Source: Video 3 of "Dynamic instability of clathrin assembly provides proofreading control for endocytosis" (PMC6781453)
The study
The authors rebuild clathrin-coated pit formation outside living cells. They shear cultured PTK2 cells by sonication to leave basal plasma membrane sheets on glass, strip off the cells' own clathrin with Tris-HCl, add pig brain cytosol with an energy source, and film what assembles.

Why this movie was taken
It follows individual clathrin molecules during pit assembly in cytosol. A very small amount of clathrin labelled with Alexa Fluor 647 (0.5 nM, about 1 in 500 of total clathrin) is the tracer, so a spot on a pit is expected to be one labelled clathrin triskelion. Most clathrin is not visible here, and pits are not marked separately. Single-channel TIRF (only signal close to the glass), shown with inverted contrast: dark spots are fluorescence. Per the methods, a pump supplies the reaction mix, starting 10 frames into imaging. The printed clock runs from 5 to 605 s; the caption gives 5 s per frame (the methods say 2 s for single-molecule imaging). Scale bar 10 µm.

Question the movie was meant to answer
How do individual labelled clathrin molecules behave at the membrane over time during pit assembly?

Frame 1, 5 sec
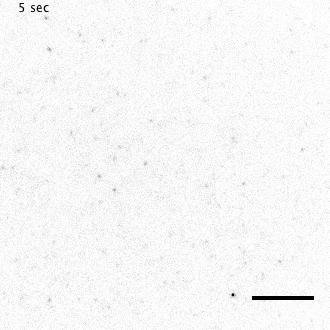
The system is the inner face of a PTK2 cell's basal plasma membrane, left on glass as an open sheet whose own clathrin has been stripped away. It should still carry transmembrane cargo receptors and phosphoinositides, chiefly PI(4,5)P2. In cells, the adaptor AP2 binds these together and recruits clathrin, a three-legged triskelion of three heavy and three light chains. Triskelia interlock into a lattice over a growing pit, which dynamin eventually cuts free, after which Hsc70 and auxilin use ATP to take the coat apart. Brain cytosol and an energy source should resupply this machinery. With about one triskelion in 500 labelled, most of the lattice stays dark to the camera, and each tracer can report when a single clathrin joins a coat, how long it stays and whether it leaves.

The membrane now appears to be at baseline: if the clock starts with imaging, the pump has not yet delivered the mix. Only sparse, faint spots rise above the noise, with no dense array of labelled clathrin. They are probably residual fluorescence or stray adsorbed material. One spot is far stronger than the rest, but a single frame cannot say whether it is one multiply labelled molecule, an aggregate or a contaminant. Sheet edges and pits cannot be made out.

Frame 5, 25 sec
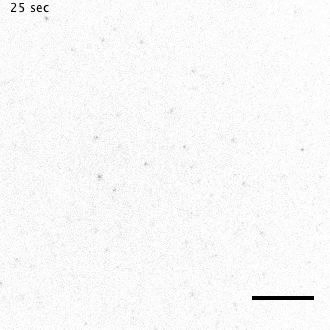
The membrane still shows no sign of coat assembly. Its residual fluorescence instead declines: between 5 and 25 s the discernible emitters fall by more than half and the faint glow by about a fifth. Bleaching at the start of illumination is the likely cause, on a sheet still waiting for cytosol, since ten frames at 5 s would put delivery near 50 s.

A few of the surviving spots hold the same positions throughout, so they are probably immobile residual fluorescence on the membrane or glass. Their stability also suggests that focus and the sheet are steady enough to follow single molecules later.

Two strong emitters behave differently. The one seen at 5 s remains at 10 s and is gone by 15 s, while another appears elsewhere only at 20 s. The first one's abrupt loss, without much dimming beforehand, fits a single fluorophore bleaching or blinking, or one particle detaching. The second is probably a brief contact with the surface or a blink. Neither can be assigned to clathrin joining or leaving a pit, but both show the kind of background event that true tracer arrivals must exceed.

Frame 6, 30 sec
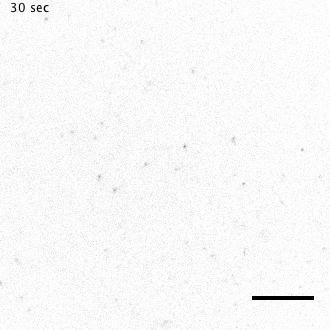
The membrane has still not begun visible coat assembly: labelled clathrin shows no net accumulation between 25 and 30 s, as expected if the cytosol has yet to arrive.

Most of the discernible emitters keep their positions, including a small central group, which supports the earlier reading that they are immobile residual fluorescence. Within this group, one emitter has nearly faded, another nearby is no longer distinguishable, and one looks somewhat stronger, while a few very faint spots appear elsewhere. These gains and losses roughly balance and are close to the noise, so they are probably blinking, bleaching or brief surface contacts. I would not read them as triskelia exchanging in a lattice.

This matters for what follows, because a tracer's disappearance alone cannot distinguish clathrin leaving a coat from its dye going dark. Convincing recruitment would need many new spots that arrive and persist over several frames.

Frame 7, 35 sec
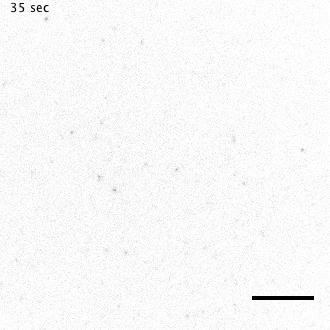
The membrane still shows no net recruitment of labelled clathrin, so coat assembly is not yet detectable, consistent with cytosol not having arrived.

Individual emitters do change. The strongest member of the central group at 30 s is gone at 35 s, leaving nothing at its position or shifted nearby, and a weaker one above it also drops out. Meanwhile a faint neighbour strengthens in place, and one spot below the group rises out of the noise. Several others stay put, showing that the sheet has not moved or drifted out of focus.

Loss within one 5 s interval suits a single dye bleaching or blinking, or one particle detaching; a multi-dye aggregate would more likely fade stepwise. The spot that strengthened was already there, so its gain is probably fluctuation rather than a triskelion arriving. This turnover sets the background rate of apparent arrivals and departures that real clathrin exchange must exceed.

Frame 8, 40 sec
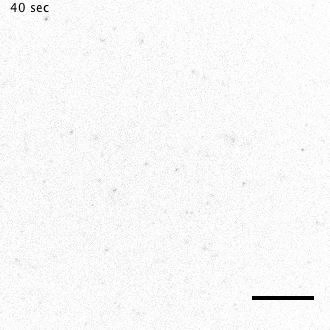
The membrane remains at its pre-assembly baseline. Labelled clathrin shows no net accumulation between 35 and 40 s, still before the expected delivery of cytosol near 50 s.

Most of the clearer emitters stay at the same sites, so the sheet remains steady and in focus. Of two neighbouring spots toward the lower left of the sheet, the stronger has vanished while the fainter remains in place. This argues against a local focus change and fits one dye going dark or one particle detaching. Left of centre, one emitter has nearly faded beside another that persists, and a few weak spots rise elsewhere.

These small gains and losses match the turnover seen earlier, so they are probably blinking, bleaching or brief surface contacts. None shows a triskelion joining or leaving a coat. The faint newcomers would need to persist over later frames to count even as stable binding.

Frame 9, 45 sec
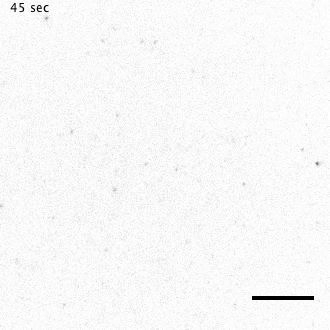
The membrane is still at its pre-assembly baseline, with no net gain of labelled clathrin between 40 and 45 s, one frame before the pump is expected to start.

One strong emitter appears near the right side of the field where nothing was distinguishable 5 s earlier. It far outshines the persistent spots around it, including a neighbour that stays in place and dims slightly. Strength alone does not rule out clathrin, because a triskelion has three heavy and three light chains and may carry several dyes. The timing argues against it, since the mix should not have arrived. A stray particle touching the surface, or a dye blinking on like the strong emitter at 20 s, is therefore more likely. If it holds its position over later frames, it has bound stably, though that alone would not place it in a pit.

Elsewhere, a close pair below centre drops out while a few weak spots rise, matching the earlier background turnover. Most clear emitters keep their positions, so the sheet remains steady going into cytosol delivery.

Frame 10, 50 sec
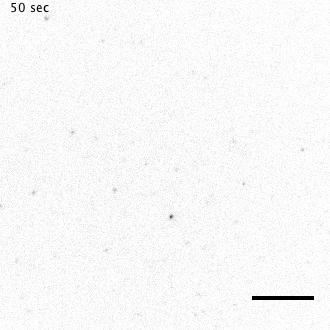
The membrane reaches the expected start of cytosol delivery without detectable coat assembly. Labelled clathrin shows no net increase between 45 and 50 s, and even with the pump just on, the mix must still cross the tubing and chamber.

The strong emitter seen near the right side at 45 s has vanished while its weaker neighbour holds its site, so it did not bind stably for more than one frame. Another, equally strong, appears just below centre where nothing was distinguishable before. These sites lie far apart, and this is the fourth such emitter, so they are more likely separate brief surface contacts or dyes blinking on than one particle moving.

A modest spot also rises at the left of the field, and a few weak ones drop out elsewhere, keeping turnover balanced. One frame cannot tell a molecule arriving from a dye recovering; persistence would be needed even to call it bound.

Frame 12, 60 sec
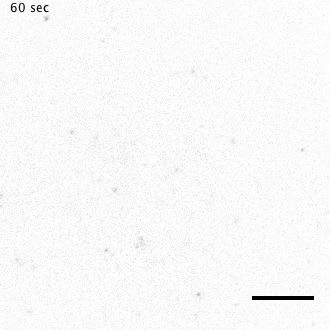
The membrane still shows no general recruitment of labelled clathrin about 10 s after the pump's expected start, so visible coat assembly has not begun, and the mix may not yet have reached the sheet.

The strong emitter below centre is gone by 55 s, again lasting one frame, and the modest spot at the left also disappears, so neither shows stable binding. A spot near the bottom, barely above noise at 50 s, strengthens at 55 s and holds its site at 60 s. Its strength and persistence would suit a bound tracer, but the faint earlier signal makes a recovering dye equally plausible.

At 60 s a loose, uneven patch nearly 2 µm across appears below centre. A single triskelion or pit would be a diffraction-limited spot, so this is probably a particle moving near the glass during exposure, or several emitters close together. It could be early debris from the flow, but that is a guess.

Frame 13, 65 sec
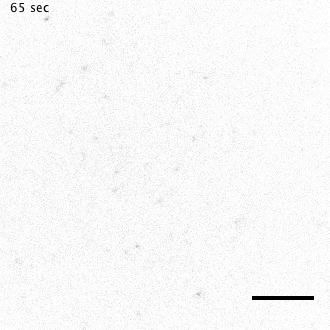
The membrane may be meeting the first fluorescent material from the flow, but coat assembly is not evident. The overall glow rises by about a tenth between 60 and 65 s, no more than it rose at 40 s, so on its own it is weak evidence. In the companion two-colour movie of this same field, the glow from the far more abundant second labelled clathrin also begins to rise at 65 s, which supports cytosol reaching the sheet about 15 s after the pump's expected start. Several weak spots appear, mainly across the upper left and centre, but they do not outnumber the losses, which include a dimmed spot near the right edge. No net binding can be claimed.

A diffuse streak roughly 2.5 µm long also appears at the upper left. Like the patch at 60 s, it is too extended for one triskelion in a pit and is probably a particle moving near the glass. That patch has dispersed, leaving a compact spot at its lower edge, so most of it was transient.

The spot near the bottom, present since 55 s, holds its site but has lost about a third of its strength, so it is attached and probably bleaching.

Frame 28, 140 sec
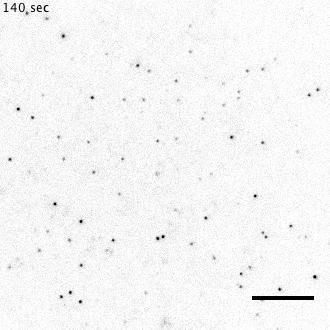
The membrane now recruits clathrin from the cytosol. Labelled molecules begin binding between 65 and 75 s, roughly 15-25 s after the pump's expected start, and by 140 s about a hundred compact spots lie scattered across the sheet. About 60% of the strong arrivals stay 30 s or more at fixed sites, well beyond the baseline turnover, so these are real bound molecules. A faint residual emitter near the upper left corner holds its site, ruling out drift. The soluble glow levels off by about 85 s, so delivery is essentially complete while binding is still slow.

The scatter suits tracers entering many separate pits, with AP2 and PI(4,5)P2 probably providing the docking sites. In the companion movie of this field, which adds a second labelled clathrin to mark pits, only about one in eight of these lasting arrivals landed where the marker was already detectable. Most therefore landed where coats were still absent or very small.

Several early arrivals land strong and then weaken in place. One member of a close pair near the centre halves by 105 s and is gone by 130 s, while the other dims and stays. Several dyes per triskelion bleaching in turn would explain this, as could a pit bending away from the glass. Other bright arrivals are lost within 15 s, possibly by unbinding.

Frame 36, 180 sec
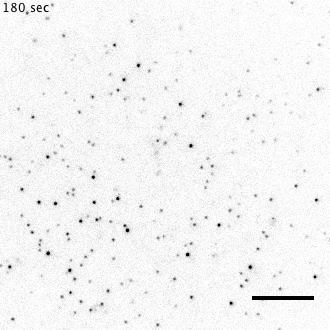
The membrane is now loading clathrin much faster than it loses it. Tracers roughly double between 140 and 180 s, climbing steeply from about 145-150 s onward, most densely in the lower left. Arrivals are abrupt, point-like and scattered, as expected if triskelia dock from solution onto many separate adaptor-rich sites. If the 1:500 ratio holds at the membrane, about 100 extra tracers imply some fifty thousand unseen triskelia, probably spread over many pits. In the companion movie of this field the pit marker also more than doubles over this interval, so the coats themselves are growing.

Once bound, many molecules stay for the whole interval, with strong ones often settling to a weaker level in place. This still fits dyes bleaching in turn. One strong spot right of centre is steady until 165 s, falls to about 60% at 170 s and a third at 175 s, and is gone by 180 s; such a staircase also suits successive bleaching better than a single unbinding step.

Two weak sites, at the lower left edge and toward the lower right, brighten sharply in place. A second tracer joining the same growing coat could explain this, though dye recovery or a chance neighbour remains possible.

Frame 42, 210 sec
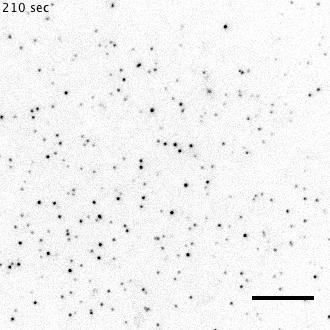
The membrane is still taking on clathrin, but losses now partly offset arrivals. Tracers rise by about 30% between 180 and 210 s, well short of the previous doubling, and many weak spots fill in toward the upper left and right. The pit marker in the companion movie of this field keeps climbing, so coats are still growing; bleaching hides some of the clathrin still bound. Of lasting arrivals between 145 and 210 s, about half landed where that marker already showed a coat, three times the chance level, so many triskelia are joining existing lattices.

Left of centre, a molecule docks at 185 s and another lands about 1 µm away at 190 s; both stay through 210 s. At that spacing they probably occupy separate pits. A site right of centre gains a spot at 185 s, dims, then brightens strongly in place by 205 s. A second triskelion entering the same coat could explain this, but so could dye recovery.

Binding is not uniformly stable. Two strong arrivals farther right at 190 s are gone by the next frame, perhaps released before neighbouring triskelia locked them in, or bleached. An older strong spot at the lower right vanishes too, while others dim in place.

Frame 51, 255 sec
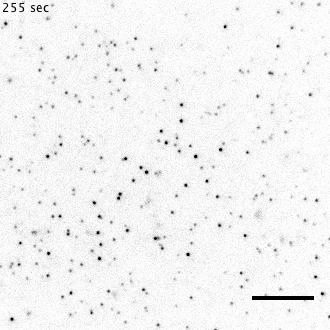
The membrane keeps drawing clathrin from the cytosol, but visible tracers barely increase: between 210 and 255 s arrivals and losses nearly balance. Coats have not stopped growing. In the companion movie of this field the pit marker rises by about a quarter over the same interval, so bleaching and loss of tracers conceal continuing assembly.

Around the centre, molecules dock at separate sites by 215, 225 and 235 s and are all still in place at 255 s. Retention for at least 20-40 s suits triskelia held by lattice neighbours and adaptors. One that lands near the left edge by 235 s falls to under half between 240 and 245 s and then holds, as expected when one of several dyes on a retained triskelion bleaches.

Losses follow two courses. Several strong older tracers fade gradually in place, while the molecule that docked left of centre at 185 s vanishes between 210 and 220 s as its neighbour 1 µm away stays. The companion movie still shows the pit marker at the vacated site, so the coat did not leave as a vesicle; the triskelion unbound or its last dye bleached. In cells, Hsc70 and auxilin drive clathrin exchange, but this movie alone cannot separate that from bleaching.

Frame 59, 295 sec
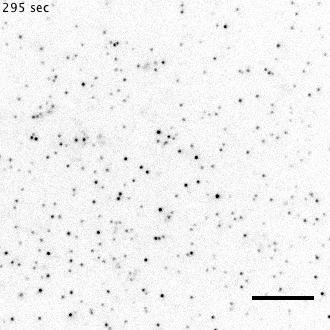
The membrane keeps exchanging visible clathrin, and new tracers slightly outpace those lost: their number creeps up by about 15% between 255 and 295 s, so clathrin is still docking from the cytosol more than three minutes after binding began. The pit marker in the companion movie of this field also rises, by about a tenth.

Two molecules about 0.8 µm apart land at the left by 270 s, and another lands just below centre by the same time. All three remain at 295 s, retention of about 25 s that suits incorporation into coats. Toward the lower right of centre, a weak site becomes much stronger by 290 s, perhaps because a second labelled triskelion joined the same growing lattice, though a close neighbour or recovered dye could look the same.

Several losses are partial. Two strong tracers above centre fall to half or less by 295 s but remain visible, and one left of centre fades in place, as bleaching of several dyes on retained clathrin would produce. Several blurred patches come and go, probably clathrin or other particles moving near the glass without being captured.

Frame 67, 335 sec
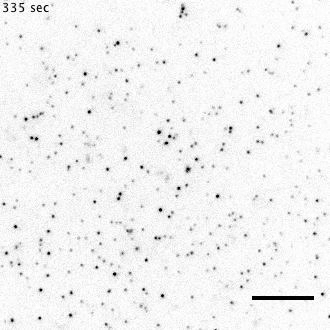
The membrane still docks clathrin from the cytosol slightly faster than visible molecules are lost: tracers rise by almost a tenth between 295 and 335 s, and the pit marker in the companion movie of this field by a similar amount.

Two faint sites, one left of centre and one in the central cluster, brighten in place by 300-310 s and stay strong through 335 s. A second labelled triskelion may have entered each growing coat, though dye recovery remains possible. Another molecule lands right of centre by 320 s and stays. At a weakly occupied site left of centre, signal jumps at 310 s and is back to its earlier level at 315 s, as if a second molecule touched an existing coat without being held. Binding therefore still ranges from brief to stable.

Right of and just below centre, one of two strong neighbours vanishes by 305 s while the other drops between 310 and 320 s and then holds through 335 s. The second course fits partial bleaching of a multi-dye triskelion better than unbinding.

A cluster about 2 µm long builds at the top from 310 s. It is too extended for one pit and is probably several nearby coats or a clathrin-bearing aggregate.

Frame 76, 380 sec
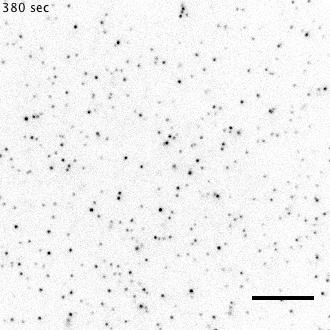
The membrane goes on docking clathrin about five minutes after binding began, with arrivals and visible losses now matched: tracer number is unchanged between 335 and 380 s. The pit marker in the companion movie of this field still creeps up by about 5%, so the coats continue to gain clathrin.

Molecules land left of centre and farther above by 350 s and remain at 380 s, retention of about 30 s that suits incorporation into coats. One below centre shows only at 355 s. A modest site toward the lower right doubles in place at 360 s, perhaps a second tracer joining the same coat.

Strong tracers are lost in stages. One in the central cluster fades over about 30 s to a remnant that stays. Another left of centre drops to about a third between 355 and 360 s and is gone by 370 s. Intermediate levels at the same site favour dyes bleaching in turn on retained clathrin over whole-molecule exchange.

A blurred bright emitter near the centre apparently wanders about 2 µm and partly returns while its neighbours stay fixed. It is probably a loosely tethered particle or membrane fragment rather than clathrin locked in a pit. The cluster at the top persists, so it is stably attached.

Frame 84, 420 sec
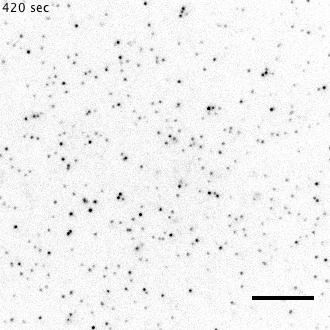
The membrane remains at its tracer plateau, still docking clathrin while visible losses match arrivals almost six minutes after binding began. The pit marker in the companion movie of this field rises by a further 5% or so, so net assembly continues beneath the steady tracer number.

At the lower left of centre, a molecule docks by 395 s and stays through 420 s, when a second appears about 0.5 µm away. Strong tracers also land by 415 s above centre and at the upper right, each within about 1 µm of weaker sites. These are probably neighbouring coats on adaptor-rich membrane, although chance proximity is common at this density.

The strong tracer below centre, in place since 265 s, loses only about a quarter of its signal by 400 s and then holds, which again favours one of several dyes bleaching on retained clathrin. One right of centre weakens from 380 s and falls to background by 400 s, by bleaching or unbinding.

Left of centre, a faint long-lived site brightens by 415 s and stays bright. A strong emitter beside it either shifts about 1 µm by 420 s or is replaced by another, so it was not firmly held.

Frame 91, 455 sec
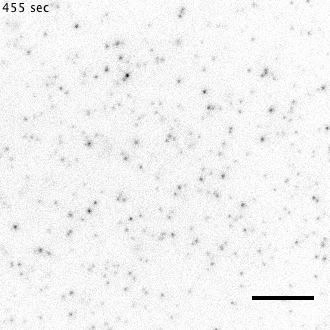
The membrane continues docking clathrin at its plateau through 450 s. The sudden dimming at 455 s is focus loss in the tracer exposure, not mass uncoating: spots weaken and blur together across the field within 5 s, yet most keep their sites. Shedding by separate coats would be staggered and leave the remaining spots sharp. In the companion movie of this same field, the pit marker stays sharp and undiminished in that very frame, so the coats are still on the membrane.

Before this, one molecule lands above and left of centre by 435 s, about 0.7 µm from a weaker site, and is still distinct at 455 s. Another arrives above and right of centre by 445 s and also stays, so stable capture continues. Other strong arrivals, including two near the centre at 425 s, last a single frame, suggesting failed capture, although blinking or bleaching is possible.

The unanchored emitter left of centre appears to travel on 1-2 µm per frame, smeared at 425 s, and is gone by 445 s. This favours one loosely held particle over successive tracers.

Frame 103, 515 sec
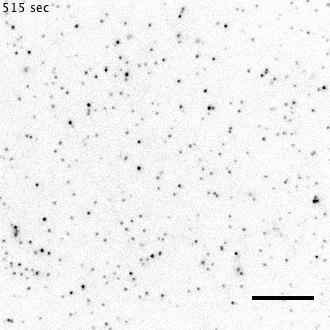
The membrane kept its clathrin through the dim frame: by 460 s sharp tracers return across the sheet, many at their earlier sites, confirming that focus was lost and coats were not shed. Labelled clathrin stays close to its plateau through 515 s, more than seven minutes after binding began. The character of binding has shifted, however. Among strong arrivals from 470 s, only about a quarter stay 30 s, against two thirds at 145-210 s. Illumination did not change, so bleaching alone does not explain this; later triskelia are probably held less firmly.

New molecules still dock stably toward the lower left by 465 s and at two more lower-left sites by 495 s. Near the top right of centre, a weak older site brightens sharply by 485 s. All four are held at 515 s, which suits incorporation into coats.

Another site below and left of centre, already occupied before the dim frame, is strong from 460 to 485 s, then drops within 5 s toward a remnant, again favouring partial bleaching on retained clathrin. One left of centre instead vanishes by 485 s, by bleaching or unbinding.

Of two strong spots left of centre at 515 s, the lower arrived at 510 s and the upper is new, as is a sudden brightening at the right edge, so their stability is untested.

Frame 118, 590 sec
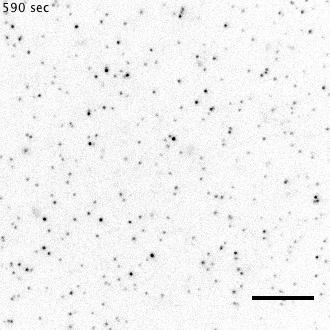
The membrane still captures clathrin more than eight minutes after binding began, but visible tracers now decline, by about a tenth between 515 and 590 s. Coats are not being lost to match: in the companion movie of this field the pit marker is steady over this period. Fewer new molecules being held while older ones bleach or unbind explains the fall better than net uncoating.

Three molecules dock by 575 s, one just above centre, one farther up and one at the lower left; all hold their sites at 590 s, suiting incorporation into coats. Another below and left of centre is strong at 565-575 s but falls to under half by 585-590 s, again favouring partial bleaching on retained clathrin.

The two strong spots left of centre at 515 s part ways. The upper is gone at 520 s, a contact of 5-10 s; signal about 1 µm below it strengthens at 535-540 s, probably another molecule joining a weakly occupied site, and remains. The lower fades slowly in place to a remnant by 590 s, as bleaching of firmly held clathrin would.

The bright group near the right edge stays attached as separate points, one fading while another holds, probably clustered coats or an aggregate. By contrast, an elongated lower-left cluster changes shape by 525 s and largely disperses by 540 s, as expected of weakly attached material.

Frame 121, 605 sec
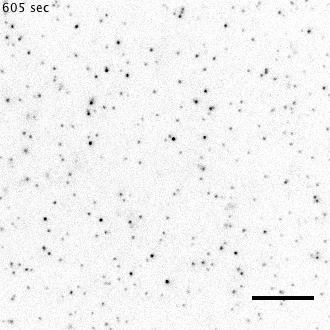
The membrane is still capturing clathrin as the film ends, about nine minutes after binding began, but visible tracers have slipped to nearly a fifth below their highest level. One strong molecule docks below centre by 595 s, and a modest one docks below and left of centre at the same time. Both hold through 605 s, so they stay at least 10 s, too briefly to establish incorporation into coats. Another strong emitter near the centre shows only at 600 s, suggesting failed capture or a blink. Strong spots right and left of centre and near the left edge are evident only at 605 s, so their stability is unknown.

Older molecules mostly keep their sites, while a pair right of centre fades to one weak spot by 600-605 s.

Overall, tracers arrive abruptly and range from brief contacts to retention for minutes, consistent with triskelia probing the membrane and some locking into lattices. The companion movie of this field shows the pit marker still in place as tracers decline, so coats remain on the membrane. Without a bleaching control, the balance between clathrin exchange and dye loss at those coats stays unresolved.

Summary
Clathrin triskelia from cytosol dock on cell-free plasma membrane, where AP2 and PI(4,5)P2 are known to recruit them and neighbouring legs lock them into lattices. From 5 to 60 s the stripped membrane shows only background turnover, fading as residual fluorescence bleaches. Labelled clathrin begins binding between 65 and 75 s and is scattered over many separate sites by 140 s. Loading accelerates from about 145-150 s, tracers roughly doubling between 140 and 180 s. They gain another 30% by 210 s, creep up to a broad peak around 425 s, then fall by nearly a fifth to 605 s. Some molecules last one frame and others stay for minutes, often weakening in place. The dim frame at 455 s is focus loss in the tracer exposure: spots are sharp at many of the same sites by 460 s. Video 4 is the same field with pits marked by a second labelled clathrin. Its pit signal keeps growing while tracers plateau, levels off near 500 s and does not fall at the end, so bleaching and loss of tracers hide continuing assembly and then mimic a decline.

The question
The movie answers partly. Individual clathrin molecules arrive abruptly at fixed, scattered sites, without visible sliding along the membrane, although fast diffusion before capture would be missed at 5 s per frame. Of strong arrivals at 145-210 s, about a fifth are gone by the next frame, two thirds still show signal at 30 s and a quarter at 4 min. Bleaching can only shorten these times, although a second tracer at the same site could lengthen some. The contrast between 45, 180 and 380 s shows recruitment most clearly. This movie alone cannot show which spots lie in pits. In Video 4, about 70-75% of lasting arrivals after 215 s landed where pit clathrin was already present (35-45% by chance), and most sites keep their pit marker after the tracer goes. Tracer loss is therefore usually unbinding or bleaching, not a vesicle leaving. Neither movie separates those two or proves that each spot is one triskelion, so they give no true exchange rate.

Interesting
1. Loading has a lag, accelerating about 75-80 s after first binding. The soluble glow is nearly level by 85 s in both movies, so slow mixing is an unlikely cause. The pit marker accelerates at the same time, which suits coats that nucleate slowly and then grow cooperatively. Confidence is moderate; varying AP2 or clathrin would test it.

2. Retention falls with time. Only about a quarter of strong arrivals at 470-545 s last 30 s, and stable dockings drop about sixfold from 145-210 s, while brief contacts continue at a similar rate. Constant illumination argues against bleaching as the cause. Mature coats may offer fewer firm sites, or release clathrin faster. Clathrin at coated pits in cells exchanges within about 10-20 s, driven by Hsc70 and auxilin, and blocking that exchange in a cell-free system reportedly abolished transferrin receptor clustering without preventing membrane deformation [PMC13695013]. The fall in retention is clear; its cause is a guess. Repeating with Hsc70 or auxilin blocked would test it.

3. Many tracers dim to a remnant in place instead of vanishing. Retained clathrin with several dyes bleaching in turn is favoured: in Video 4 the pit marker at these sites does not fall beyond what signal bleed-through explains, which argues against the whole pit moving away from the glass. Singly labelled clathrin and varied laser exposure would settle it.

4. About a fifth of the sites carrying a clear tracer at 180 s also show signal at 380 and 605 s, against about 3% by chance. Long-retained clathrin or repeated docking at lasting coats could explain this.

